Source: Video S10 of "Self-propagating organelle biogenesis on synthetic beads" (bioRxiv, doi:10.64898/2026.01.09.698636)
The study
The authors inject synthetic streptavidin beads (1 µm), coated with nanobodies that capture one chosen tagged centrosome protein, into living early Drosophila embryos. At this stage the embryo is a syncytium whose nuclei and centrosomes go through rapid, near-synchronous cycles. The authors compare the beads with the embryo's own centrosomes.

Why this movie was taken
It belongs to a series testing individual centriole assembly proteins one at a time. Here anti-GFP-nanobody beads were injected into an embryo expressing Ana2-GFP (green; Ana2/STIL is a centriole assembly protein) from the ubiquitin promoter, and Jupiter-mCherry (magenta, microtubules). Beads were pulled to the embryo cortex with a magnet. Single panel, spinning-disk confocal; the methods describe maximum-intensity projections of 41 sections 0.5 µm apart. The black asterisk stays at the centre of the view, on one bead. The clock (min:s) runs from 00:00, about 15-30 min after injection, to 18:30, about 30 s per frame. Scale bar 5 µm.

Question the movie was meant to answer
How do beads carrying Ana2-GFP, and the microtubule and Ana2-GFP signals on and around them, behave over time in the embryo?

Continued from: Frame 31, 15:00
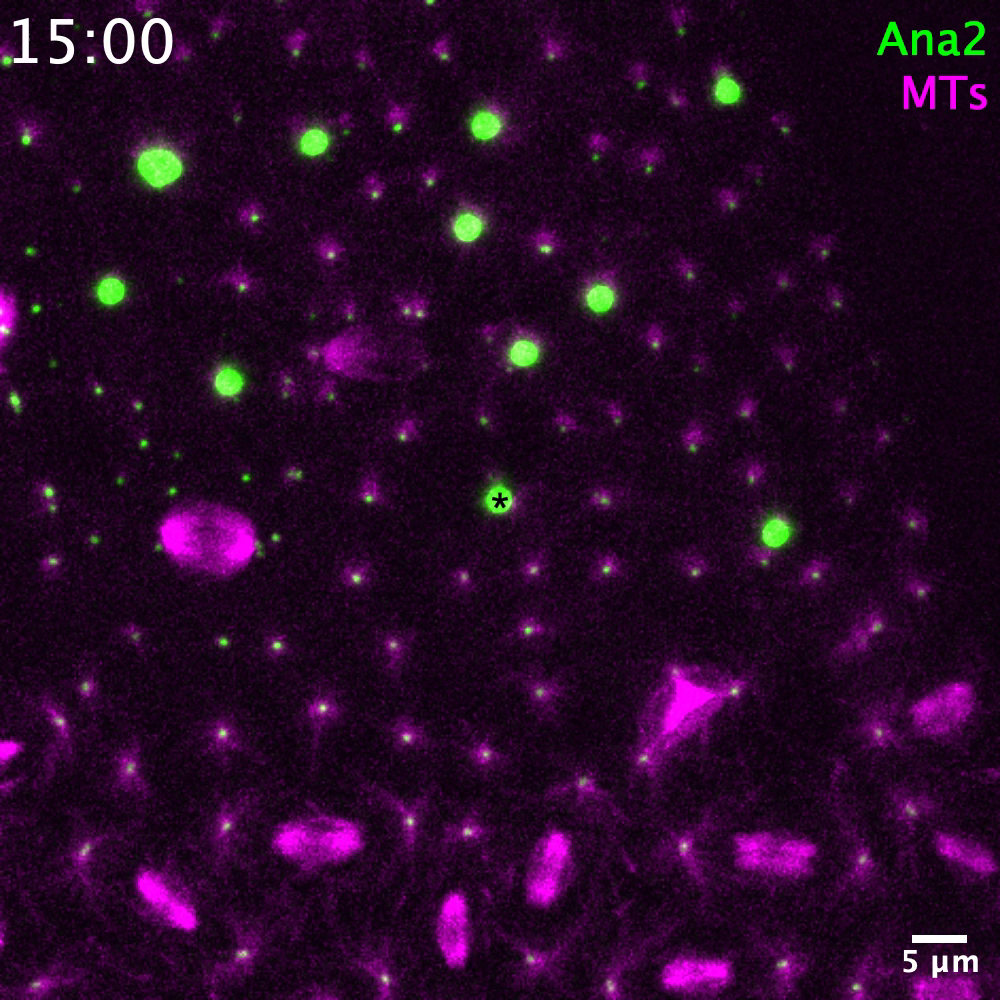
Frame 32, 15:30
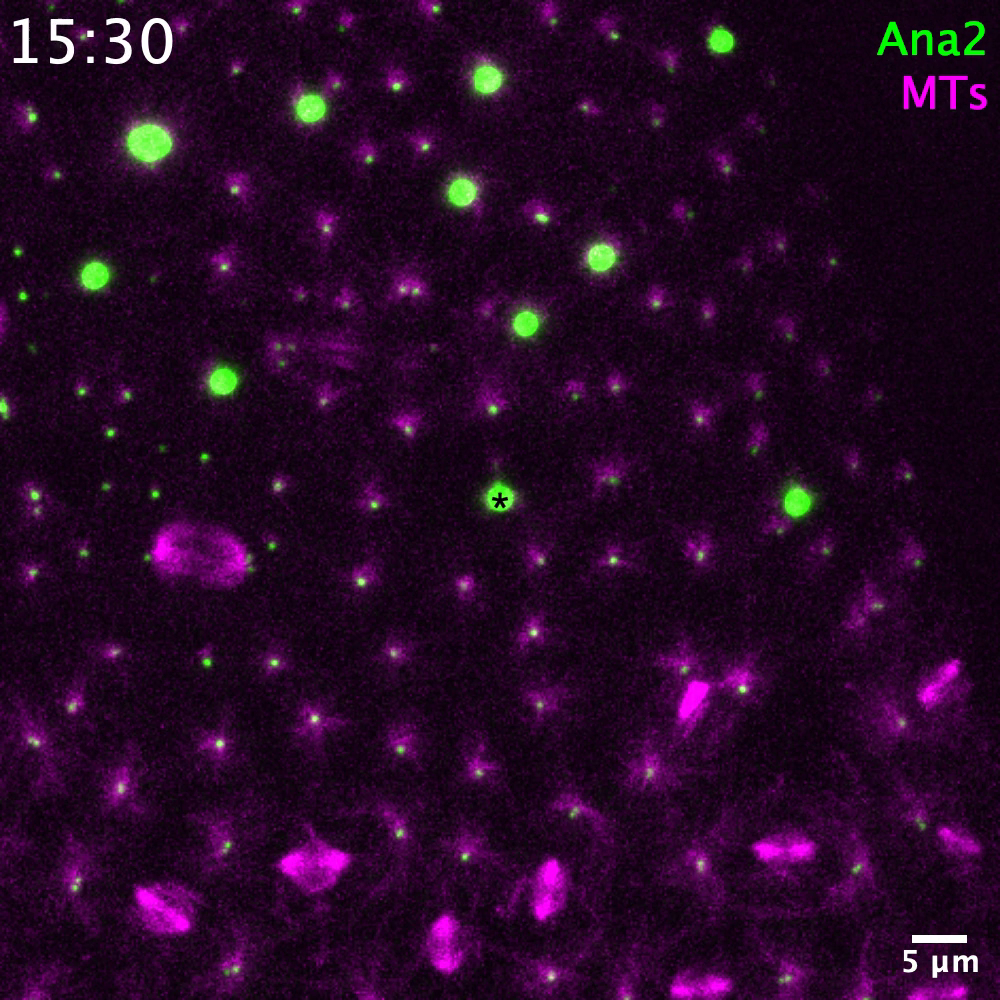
The normal nuclei have entered telophase. Within 30 s their central spindles compact from about 7-8 to 6-6.5 µm, leaving two dense Jupiter-mCherry lobes around a dimmer middle, while spreading asters surround the detached Ana2-marked poles, some now doublets. As in the last division, crosslinkers such as Feo/PRC1 probably pack the bundles.

The tripolar spindle catches up: its arms vanish, leaving one bar about 4 µm long, aligned between the two closer poles and the distant one. It has probably resolved into a pseudo-bipolar division, supporting partial clustering, though chromosome partition cannot be judged.

Among the beads, the small patch collapses to faint parallel streaks beside three Ana2 foci, and the bipolar mass dims and hollows without elongating. Both now seem to be leaving mitosis late, although Ana2 foci around the mass remain nearly bare.

Other free centrosomes regrow asters. The beads drift outward by up to about 4 µm without gaining asters; a faint Jupiter spot about 3 µm from the reference bead could be its earlier neighbour.

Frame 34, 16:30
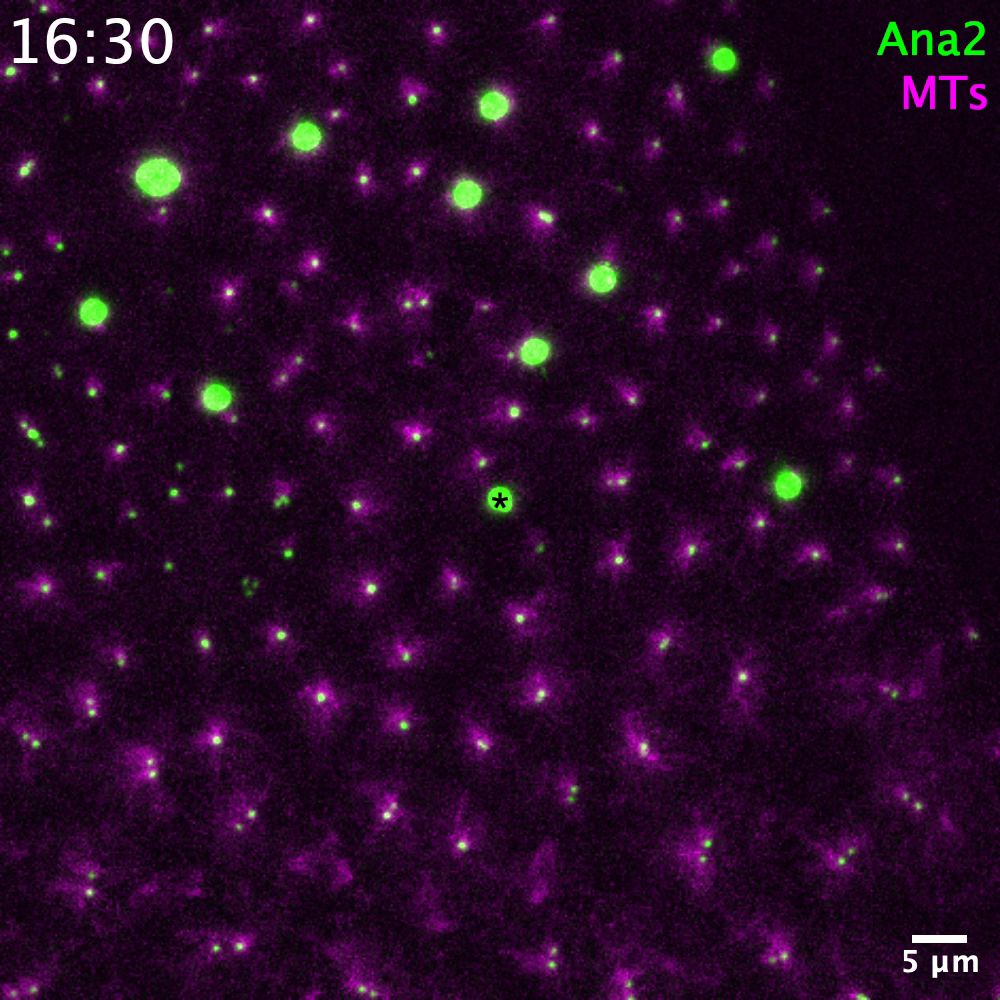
The nuclei have left mitosis and the next centrosome cycle is starting. By 16:30 the central spindles have dispersed into faint remnants, and many Ana2 foci at the former poles are doublets about 1-2 µm apart in shrinking asters, probably newly disengaged centrioles. The former tripolar spindle's bar thins to a short rod, then vanishes.

The microtubule mass among the beads collapses within 30 s without elongating, so it probably left mitosis without segregating chromatin. It leaves Ana2 foci, including a tight cluster with little Jupiter, while other free centrosomes brighten. One nearby focus resolves into a doublet, then a cluster of about three, suggesting extra centrioles or clustering.

The Jupiter halos of most Ana2 beads strengthen again, to roughly double their mitotic low, repeating the previous exit. The reference bead's Jupiter spot now has a clear Ana2 focus and moves from about 3 to 4 µm away. Several other beads also have adjacent Ana2 foci with Jupiter. This recurs near the same cycle stage as the earlier releases, strengthening the case for cycle-linked assembly and release, though occasional trapped centrosomes remain possible. Beads drift inward again by 2-3 µm, so such flow is not confined to mitotic entry.

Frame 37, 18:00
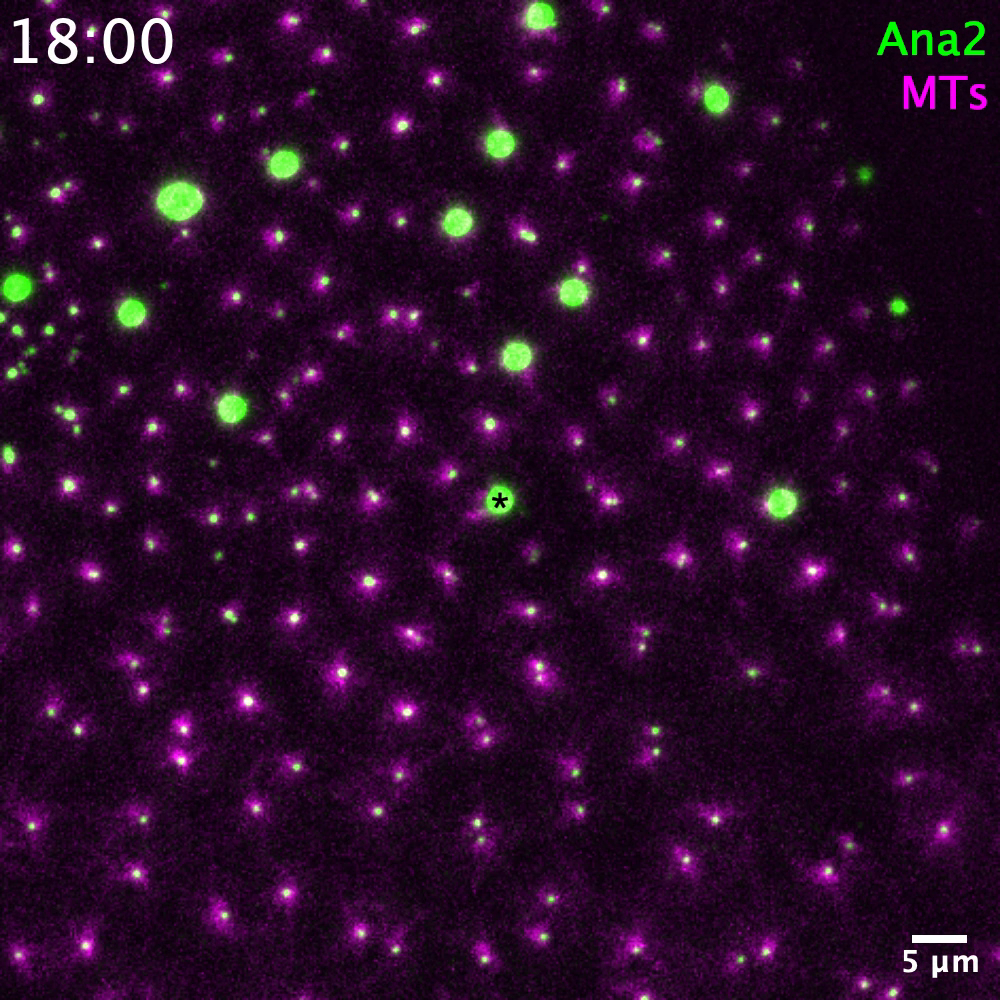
The embryo has returned to interphase. Central-spindle remnants disappear by 17:30, asters become compact, and many nucleus-associated Ana2 doublets open from about 1-2 to 3-4 µm, probably as motors and actomyosin move sisters around new nuclei. Free doublets separate less: one goes from about 1.4 to only 1.9 µm.

Around the collapsed mass, many nearly bare Ana2 foci regain small asters, so their microtubule organisation was probably suppressed rather than lost. The tight Ana2 cluster fades instead, and only a dim focus remains nearby.

Several beads now shed Ana2 foci with asters. Two foci move steadily from about 2 to 4 µm from their beads, and the reference bead's neighbour moves from about 4 to 5.5 µm. At 17:00 a small Ana2 nub bulges from the reference bead without its own aster and fades by 18:00, while a fresh Jupiter patch grows on another side. Assembly at the surface is therefore uneven, and Ana2 and microtubules need not appear together. Repeated release from different beads in interphase favours beads seeding centrosome-like particles over chance trapping, though Ana2 alone cannot prove they contain centrioles. The beads keep moderate Jupiter halos and drift inward by up to 3-4 µm.

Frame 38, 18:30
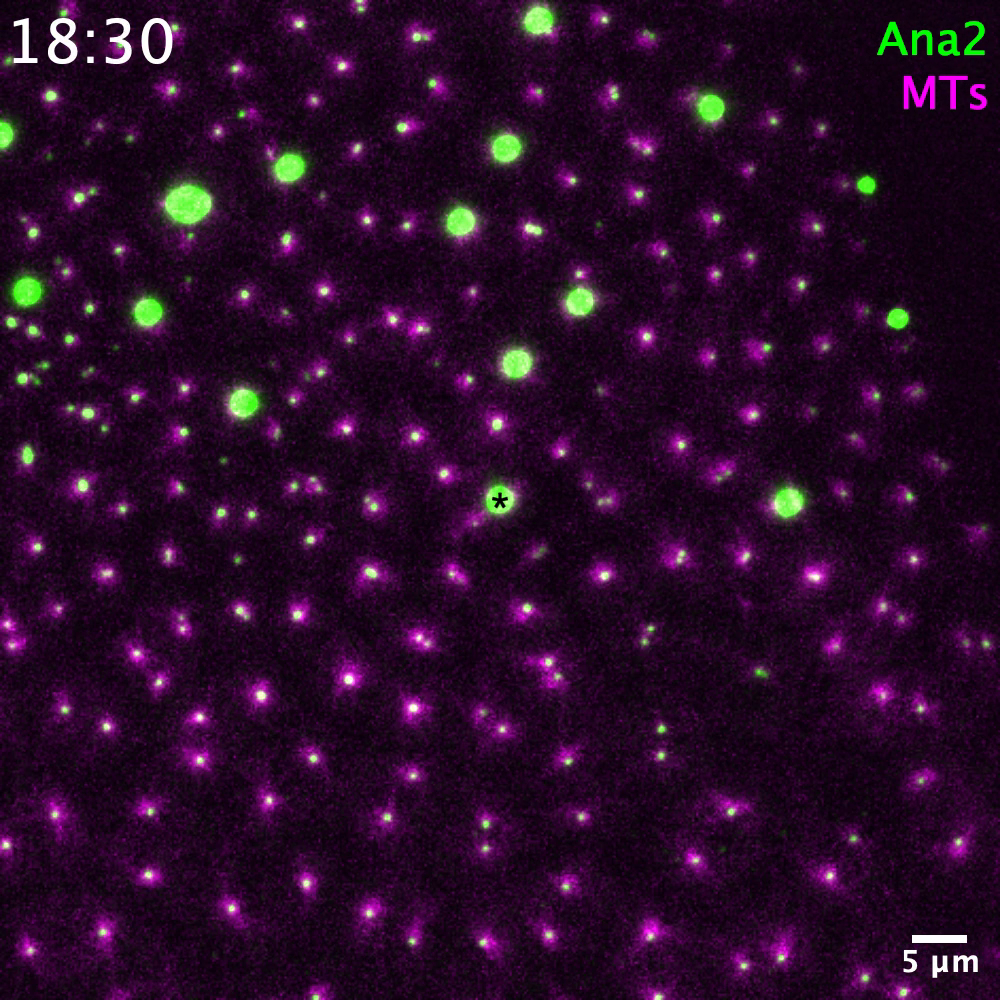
The embryo is progressing through interphase, and its sister centrosomes are still separating. Several nucleus-associated Ana2 pairs go from about 3 to 4 µm apart in 30 s, and tighter ones from about 1.7 to 2.4 µm. A free doublet among the beads also opens, from about 1.9 to 2.6 µm, so separation there is slower to start but not blocked.

Release from the beads is uneven at this point. The reference bead's newest Jupiter patch stretches outward to about 3 µm, with at most faint Ana2, while its earlier neighbour moves only slightly, to nearly 6 µm. Two other neighbouring foci hardly move, and one comes slightly closer to its bead, so departure is probably not a steady push. Another bead gains a weak Jupiter patch.

Across two mitoses, the Ana2 beads have carried modest Jupiter halos in interphase and lost most of them in mitosis, as the free centrosomes do. With the repeated appearance of small Ana2-positive organisers at their edges, this is best explained by beads seeding centrosome-like particles. Without another centriole marker, their internal structure stays unknown, and occasional trapped centrosomes cannot be excluded.

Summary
The embryo's nuclei and centrosomes share one cytoplasm and one cell cycle, and the movie spans two mitoses. Sister centrosomes separate around nuclei (01:30), bipolar spindles form by 03:00, anaphase comes at 05:00-05:30, and Ana2-marked sister centrosomes split by 07:30. The cycle then repeats: mitotic entry at 11:30-12:30, anaphase at 14:30-15:00, interphase by 18:00. Free centrosomes crowd the bead zone without obvious nuclei and are probably mostly bead-derived particles. They follow the cycle, losing most of their asters in mitosis, just when nuclear poles are strongest, and regaining them afterwards. Detectable Ana2 foci rise from about 95 to 175, through duplication and probably bead release, though inflow may add to them.

The Ana2 beads stay bright throughout. Their Jupiter halos are modest, about 60% of those around free foci at the start, and cycle with them: down by two-thirds by 04:30, doubled between 05:30 and 06:00, low again in the second mitosis, partly restored afterwards. Small asters, many with an Ana2 focus, appear at bead edges and some move away (00:00-01:30, 06:00-10:00, 16:30-18:30). Beads, centrosomes and spindles also drift together and apart with the cycle, suggesting bulk cytoplasmic flow.

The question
Beads loaded with Ana2-GFP organise microtubules, modestly and with the cycle, and very probably make centrosome-like particles. Between 06:30 and 08:00 the reference bead's halo matches those of free centrosomes, then two asters emerge from it and move to about 4 and 7 µm away. The paper's movies of beads carrying Plk4 or Polo show normal nuclei around the beads and no crowd of free asters, whereas beads carrying Asl or Sas-6/Ana2 produce a similar crowd. That makes trapped or nucleus-derived centrosomes a weaker explanation for most of the particles. Without a second centriole marker, this movie cannot show whether they contain true centrioles; overexpressed Sas-6/Ana2 particles nucleate microtubules without being centrioles (PMC7328145).

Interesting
1. Bead halos fall in mitosis and return on exit, and particles leave beads mainly outside metaphase. Falling Cdk1 activity may license their assembly or release. Confidence is high for the halo cycle, moderate for release timing, low for mechanism. Test: image Sas-6, Asl and Plk4 on beads, use electron microscopy, and arrest the cycle or inhibit Plk4.

2. Ana2 foci around the late microtubule mass are nearly bare at 15:00 and many regain small asters by 18:00. The mass may compete for tubulin or pericentriolar material, or that zone may lag in the cycle. Confidence is high for the recovery, low for the cause. Test: image Cnn or γ-tubulin with a Cdk1 sensor, and ablate the mass.

3. A free centrosome captured by a spindle in the first mitosis is inherited by a daughter nucleus and becomes the third pole of a tripolar spindle in the second (12:00). That spindle lags at anaphase (14:30), then resolves into one central bar (15:30). If it came from a bead, a bead-made particle can act as a spindle pole and disturb division. Confidence is high for the lineage, low for bead origin, and moderate for two poles clustering, because tilt could mimic it. Test: photoconvert Ana2 on beads, label histone and kinetochores, image in 3D, and inhibit Ncd.

